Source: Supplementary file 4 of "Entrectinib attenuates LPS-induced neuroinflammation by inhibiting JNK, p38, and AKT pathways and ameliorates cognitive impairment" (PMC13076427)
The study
The authors test how Entrectinib, a TRK kinase inhibitor used against cancer, affects inflammatory responses in cultured mouse microglia and in mice given lipopolysaccharide (LPS).

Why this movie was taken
It belongs to the live imaging of BV2 cells (mouse microglial line) given amyloid beta. Cells received LPS (200 ng/mL) or PBS for 30 min, then Entrectinib (1 µM) or DMSO for 23.5 h; pre-incubated Alexa Fluor 488-conjugated Aβ1-42 was added just before imaging. Green is the labelled Aβ1-42; grey appears to be transmitted light. Single panel, high-speed confocal microscope, 37 °C, 5% CO2. The file has no descriptive caption or treatment label; by file order it may be LPS plus Entrectinib, but this is unsure. The methods state 1 h of imaging; the printed clock appears to run from 0 to 49 s over 50 frames, so true frame spacing is uncertain. Scale bar appears to read 10 µm.

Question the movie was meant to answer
Where is the fluorescent Aβ relative to the cells, and does this change over the recording?

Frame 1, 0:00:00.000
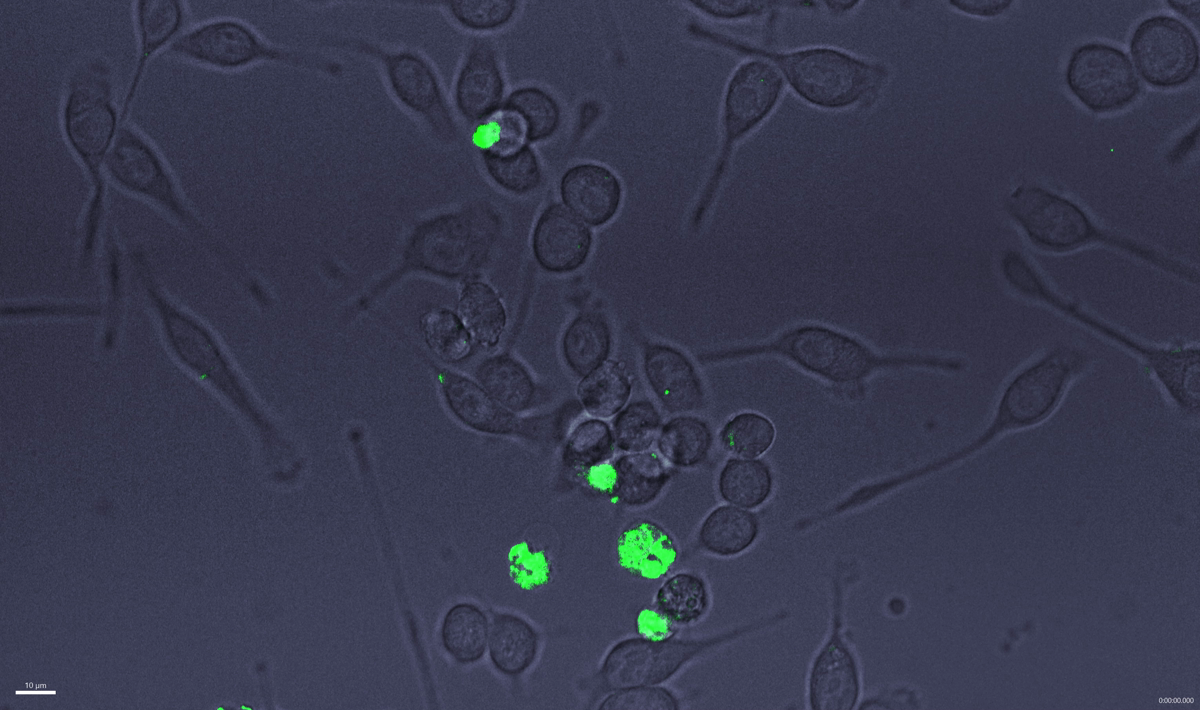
Microglia are the brain's resident phagocytes, and these BV2 cells stand in for them in culture. Microglia bind aggregated Aβ through surface receptors such as scavenger receptors, CD36, TLRs and TREM2, draw it in by actin-driven engulfment, and pass it to lysosomes. Soluble Aβ can also enter by fluid uptake. LPS, acting through TLR4, shifts this machinery along with cytokine output, and the experiment asks whether Entrectinib changes how the cells handle Aβ; which treatment this dish received is not certain.

The population is mixed: many cells are adherent and spindle-shaped with long processes, while others are rounded and clustered. Aβ is distributed very unevenly among them. Most cells carry none that is detectable, and a few have one or several small puncta within or at the edge of their outlines, possibly early endocytic cargo or surface-bound aggregates. Most of the signal sits in a few dense deposits. Compact ones abut clustered cells and a granular, vacuolated round cell, whereas two patchy ones are roughly the size of a cell body. Those two could be heavily loaded phagocytes, but dying cells that have bound Aβ, or free aggregates, are equally plausible. Overlap in one image cannot separate internalised from attached Aβ, so movement with, or into, a cell is the thing to watch.

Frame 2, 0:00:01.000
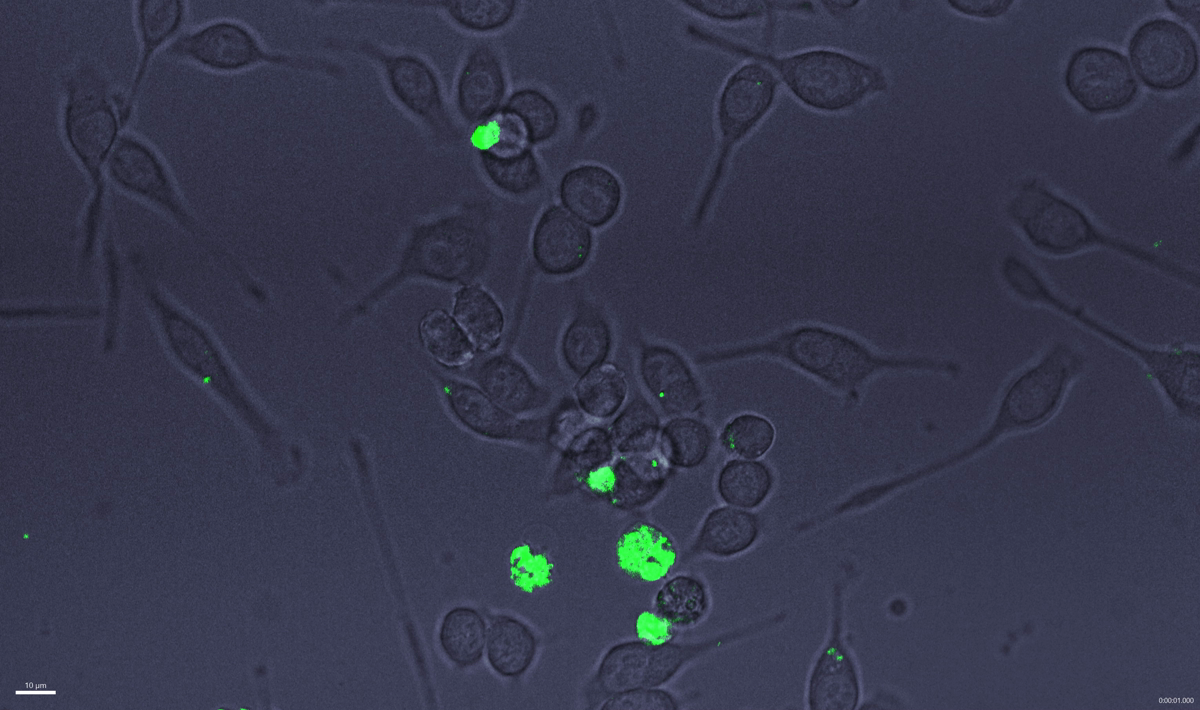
More adherent microglia now carry detectable Aβ, as small puncta, while the dense deposits hardly change. A spindle cell near the lower edge that had none shows several at the base of its process, and puncta also appear on other cells' thin processes and in one of the paired round cells. The single punctum in the elongated cell at far left is brighter. Aggregates from the medium are probably landing on and sticking to cell surfaces, perhaps with the first endocytosis. Vesicles or particles drifting into the thin confocal plane would look the same, so one step cannot establish uptake.

In the central cluster, cells shift and change shape against each other, and the two granular round cells alter their contact, as motile, actin-driven cells do. That much remodelling is hard to fit into one second; roughly a minute per frame, as 1 h over 50 frames implies, is more plausible. Over that time, the patchy deposits keep their form and have not been visibly taken up or broken apart.

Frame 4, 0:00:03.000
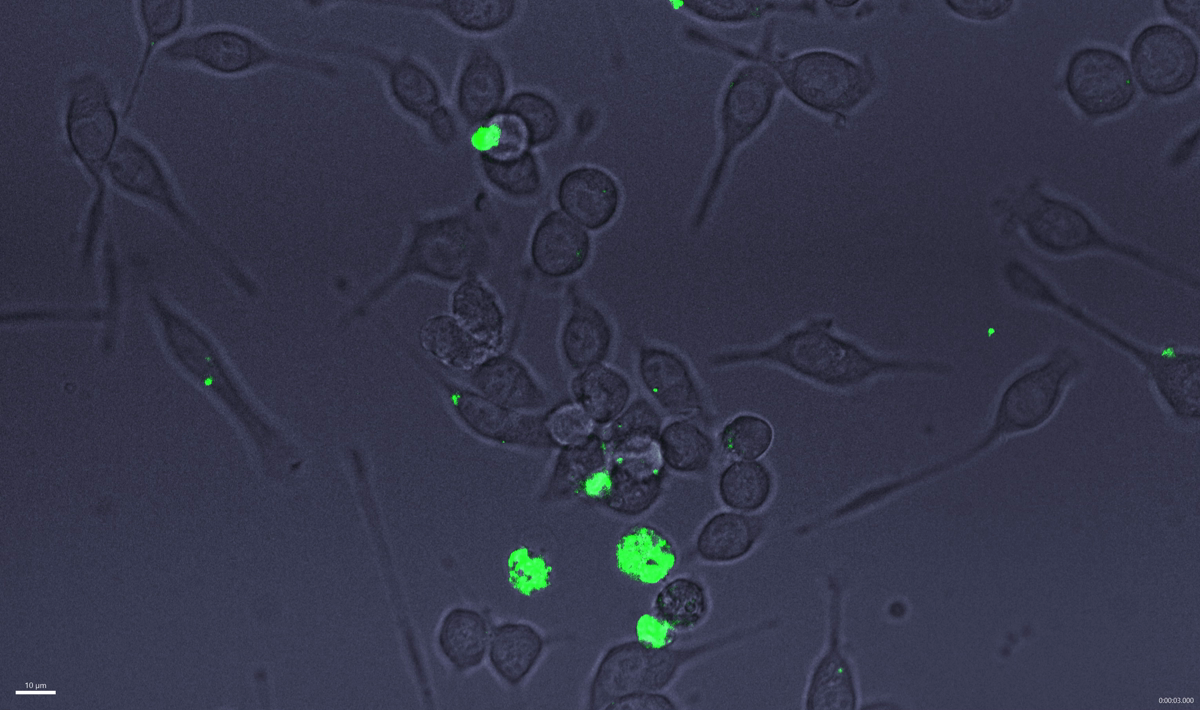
The microglia are moving small Aβ particles around more than they are steadily accumulating them. In the central cluster, cells keep sliding and reshaping against each other, one rounded cell becomes distinct from its neighbours, and several puncta now lie along the contacts between cells. The compact deposit there shifts slightly with the cells, suggesting it is attached to them. The elongated cell beside the cluster gains a larger clump at its tip, and one builds on a process at far right; such protrusions probably catch aggregates from the medium.

Puncta in the far-left elongated cell and the spindle cell above the cluster stay within the cell outlines across successive frames, as bound or endocytosed cargo would. By contrast, the lower spindle cell falls from several puncta to one, and isolated particles come and go between cells. Loss of focus explains this better than degradation, so my earlier impression of spreading Aβ was partly particles crossing the plane. The two patchy deposits remain intact.

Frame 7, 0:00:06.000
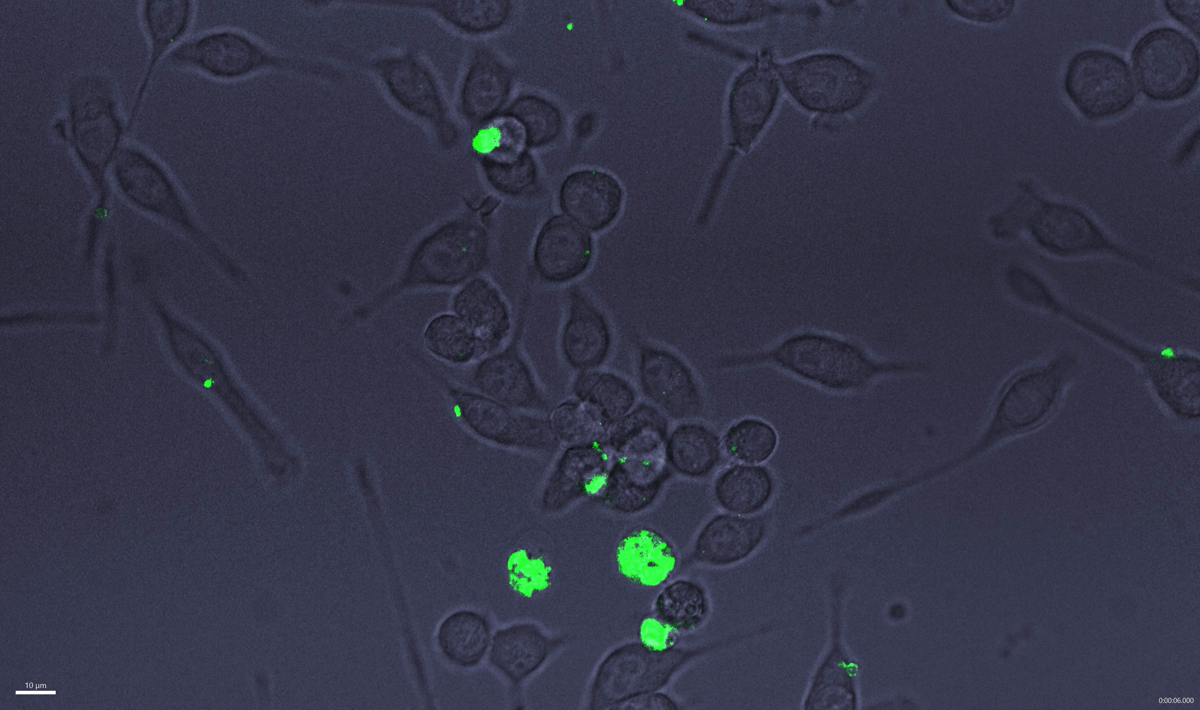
The clustered microglia are holding Aβ at their contacts and probably working at the deposit there. The compact deposit shrinks and elongates stepwise while a short chain of puncta persists along the junction beside it. Cells could be pulling fragments away with actin-driven protrusions, but tilting of the deposit or a shift out of the confocal plane would also shrink it, and no piece is seen to detach.

Elsewhere, Aβ stays with protrusions: the elongated cell keeps its tip clump, which dims and then returns compact, and the far-right process keeps its own. A faint patch also persists on a far-left process. The lower spindle cell loses its signal, then gains Aβ that outlines a round body 3–4 µm across at its edge, with a short arm reaching onto the cell. Aβ coating a small particle, shed bleb or piece of debris stuck to the membrane fits this better than internal cargo. Free particles last only one frame, as drifting aggregates would.

One of the lower paired cells pushes out processes, showing active motility. The two patchy deposits remain essentially unchanged, giving no sign of clearance.

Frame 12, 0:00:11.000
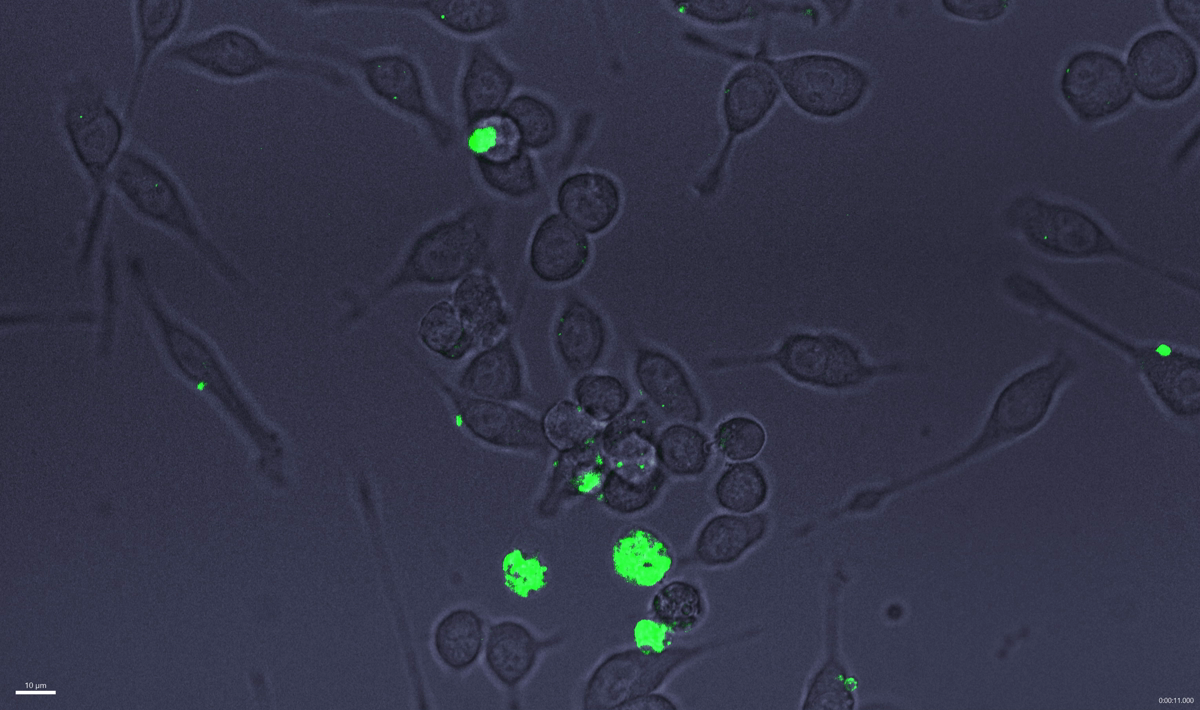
The central cluster is retaining its Aβ, not visibly consuming it. The compact deposit breaks into patches at one point, then becomes dense again in the same place, so the shrinkage I tentatively linked to cells pulling it apart was more likely tilting or a focus shift. Puncta persist along the neighbouring junction and now recur on the far side of the adjoining cell and just below the deposit. They could be fragments, surface-bound aggregates or endocytic vesicles moving around it; none is seen to detach from the deposit. A pair of puncta stays with the bright rounded cell, as bound or internalised cargo would.

Two cells at the top of the cluster become rounder and more distinct, so contacts there are still being remodelled. The clump on the lower spindle cell now persists from frame to frame, supporting stable attachment or uptake, whereas the faint patch on the far-left process fades. Most other new puncta are brief. The two patchy deposits keep their size, with no sign of clearance.

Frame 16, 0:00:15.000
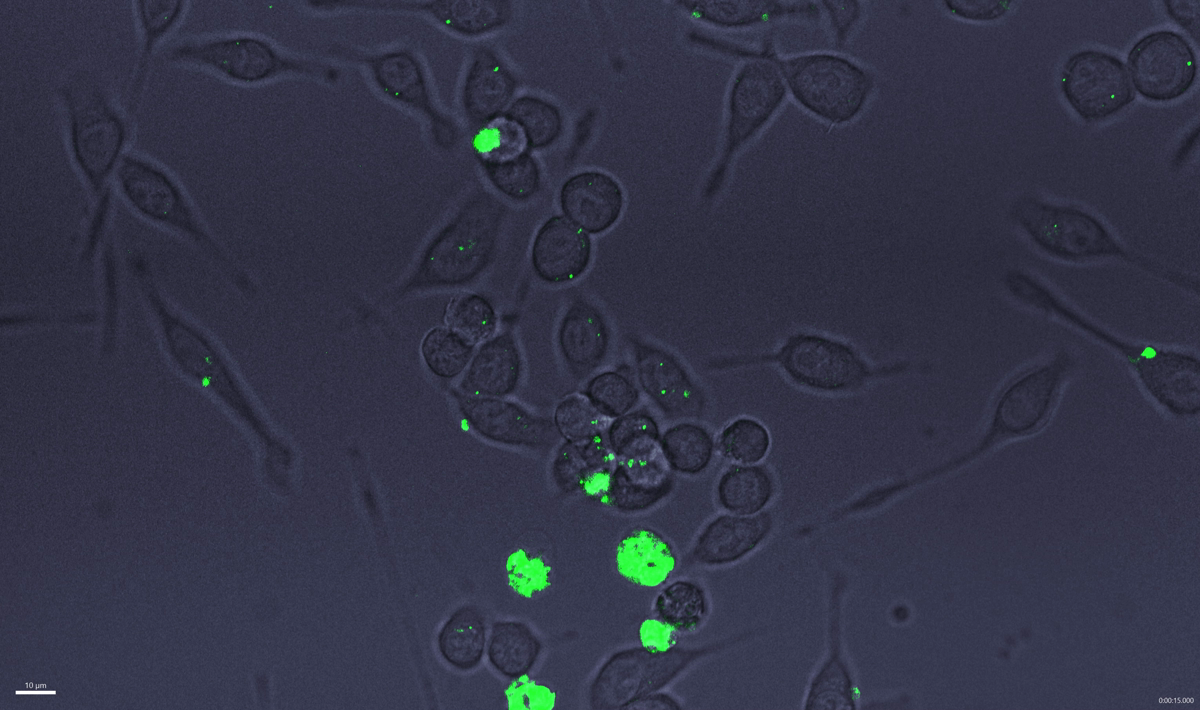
Aβ puncta are now accumulating in or on the adherent microglia, which weakens my earlier view that the cells mostly shuffle existing particles. The spindle cell above and to the right of the central cluster goes from faint specks to two or three clear puncta that stay within its outline while shifting position. Its neighbour, the large spindle cell higher up and one of the lower paired cells also gain signal. Endocytic vesicles moving through the cytoplasm would look like this, but particles riding on the membrane would too.

In the cluster, a row of puncta now extends from beside the compact deposit across the bright rounded cell, whose neighbours keep rearranging. The deposit itself stays dense, so the row need not come from it.

A third patchy, cell-sized deposit enters the field below the paired cells while the other two stay put. Independent movement fits a loaded, motile cell, or a loose aggregate drifting in. No large deposit is visibly cleared.

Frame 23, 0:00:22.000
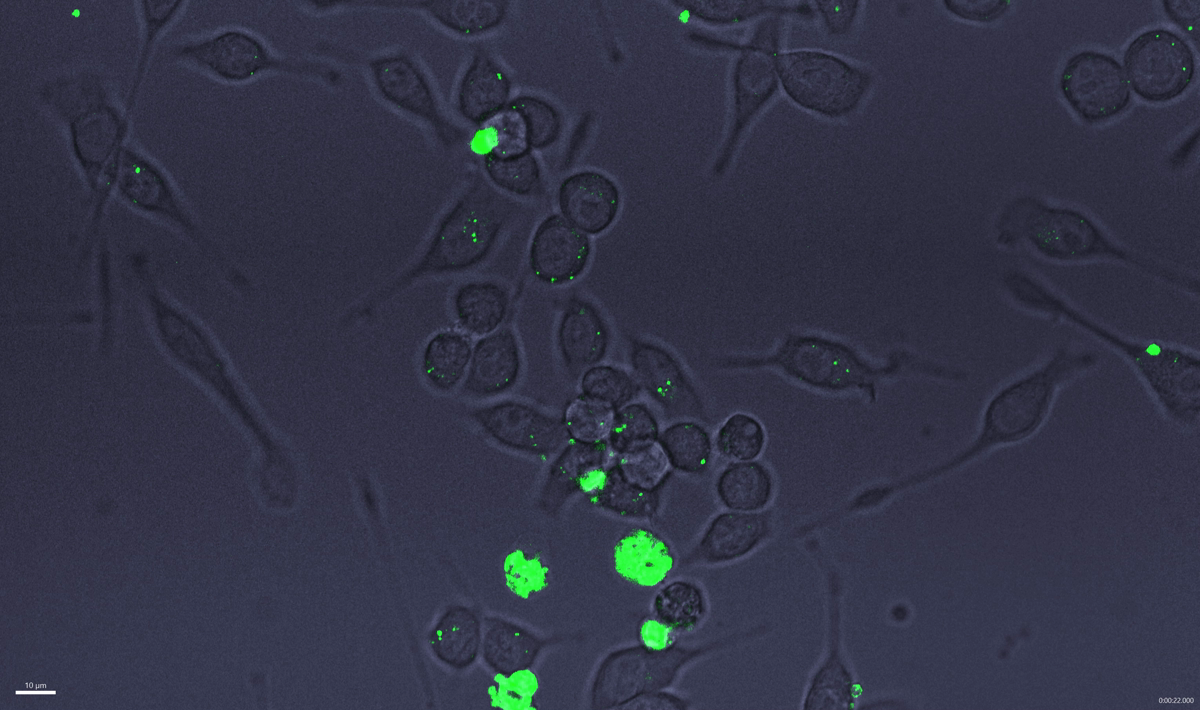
The microglia are carrying Aβ as small puncta in more cells, which strengthens the case for binding and probable endocytosis. Puncta now recur in both lower paired cells, near the edges of the rounded cells above the cluster, and in the mid-right spindle cell as it reshapes its process. In the spindle cell beside the cluster, scattered puncta draw into a tight group while staying within its outline, as endosomes gathering along microtubules might; surface clustering is also possible.

Aβ is not held permanently in this plane. The elongated cell beside the cluster loses its tip clump abruptly, and the far-left cell's long-lived punctum fades, so my reading of both as stably held was too strong. Detachment or a height change explains this better than rapid degradation.

In the cluster, the row across the bright rounded cell disperses as cells shift, while puncta remain at neighbouring junctions. The third large deposit moves and changes outline, but the original two patchy deposits persist, again showing no clearance.

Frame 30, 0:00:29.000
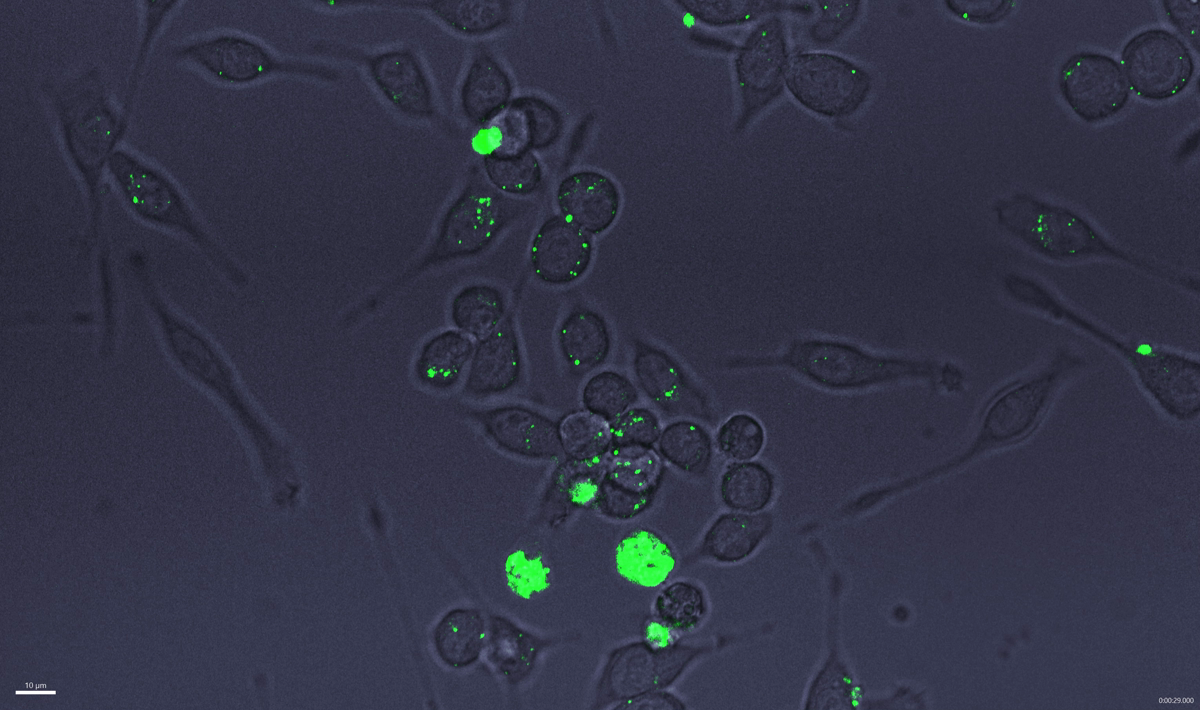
The microglia are now clearly building up Aβ as many small puncta, consistent with continuing endocytosis across the population. In the central cluster, puncta multiply over several adjoining cells and now scatter across the bright rounded cell. The spindle cell above the cluster, one cell of the far-left pair and the far-right spindle cell also gain groups over their cell bodies, and one cell of the trio gathers a clump at one side. Such groups fit endosomes converging on lysosomes, but one plane cannot exclude surface-bound particles. Cells only micrometres away stay nearly empty, and the mid-right spindle cell loses most of its puncta while reshaping its process, so loading remains uneven.

The third large deposit moves onto a lower paired cell and leaves the confocal plane. It slides along that cell's edge and over its margin, then its Aβ signal vanishes just as a refractile mass appears at the same spot and shifts over the cell's middle. The mass is probably the deposit itself, riding over the cell's upper surface or lifted as the cell crawls beneath it. Little bright cargo lies inside the cell in this plane, so engulfment is not shown. The deposit by the vacuolated cell becomes smaller and irregular, perhaps through tilting or cell pulling. The original two patchy deposits persist, so visible uptake appears limited to small particles.

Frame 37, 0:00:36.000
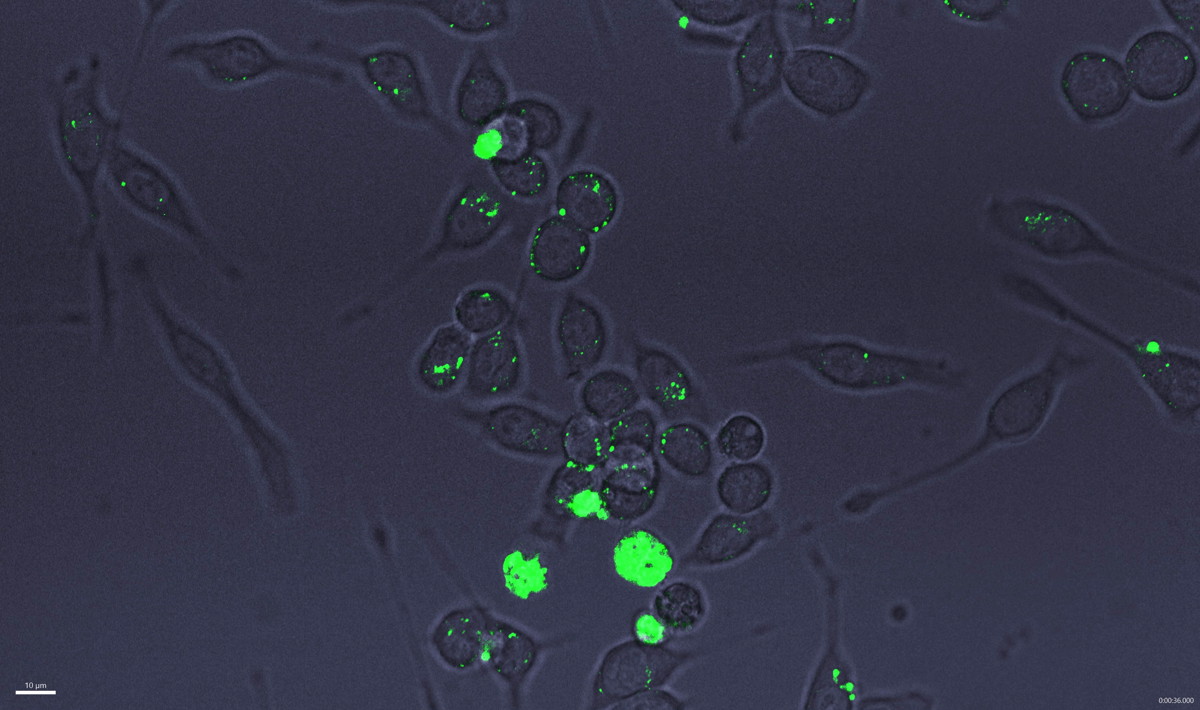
The microglia keep gaining small Aβ puncta, and the pattern still fits continuing binding and endocytosis. All three cells of the trio now carry signal, one with puncta merging into elongated clumps, and the spindle cell beside the cluster keeps a tight group over its body, probably endosomes gathering. In the two touching round cells higher up, however, many puncta line the rim, where membrane-bound particles and early endosomes look alike. In the far-left pair, the cell that had gained a group loses most of it while its neighbour gains some.

The lower paired cells still hold the third deposit. The refractile mass slides from the middle of the right cell to the contact between the two, and a bright clump with a granular Aβ haze reappears on and beside it and persists. This supports the deposit having stayed attached, mostly out of plane, and not having drifted away. The cells may be moving it over their surface together, though engulfment is not shown.

The cluster's deposit enlarges and the one by the vacuolated cell becomes compact again, arguing against steady consumption. The two patchy deposits remain intact.

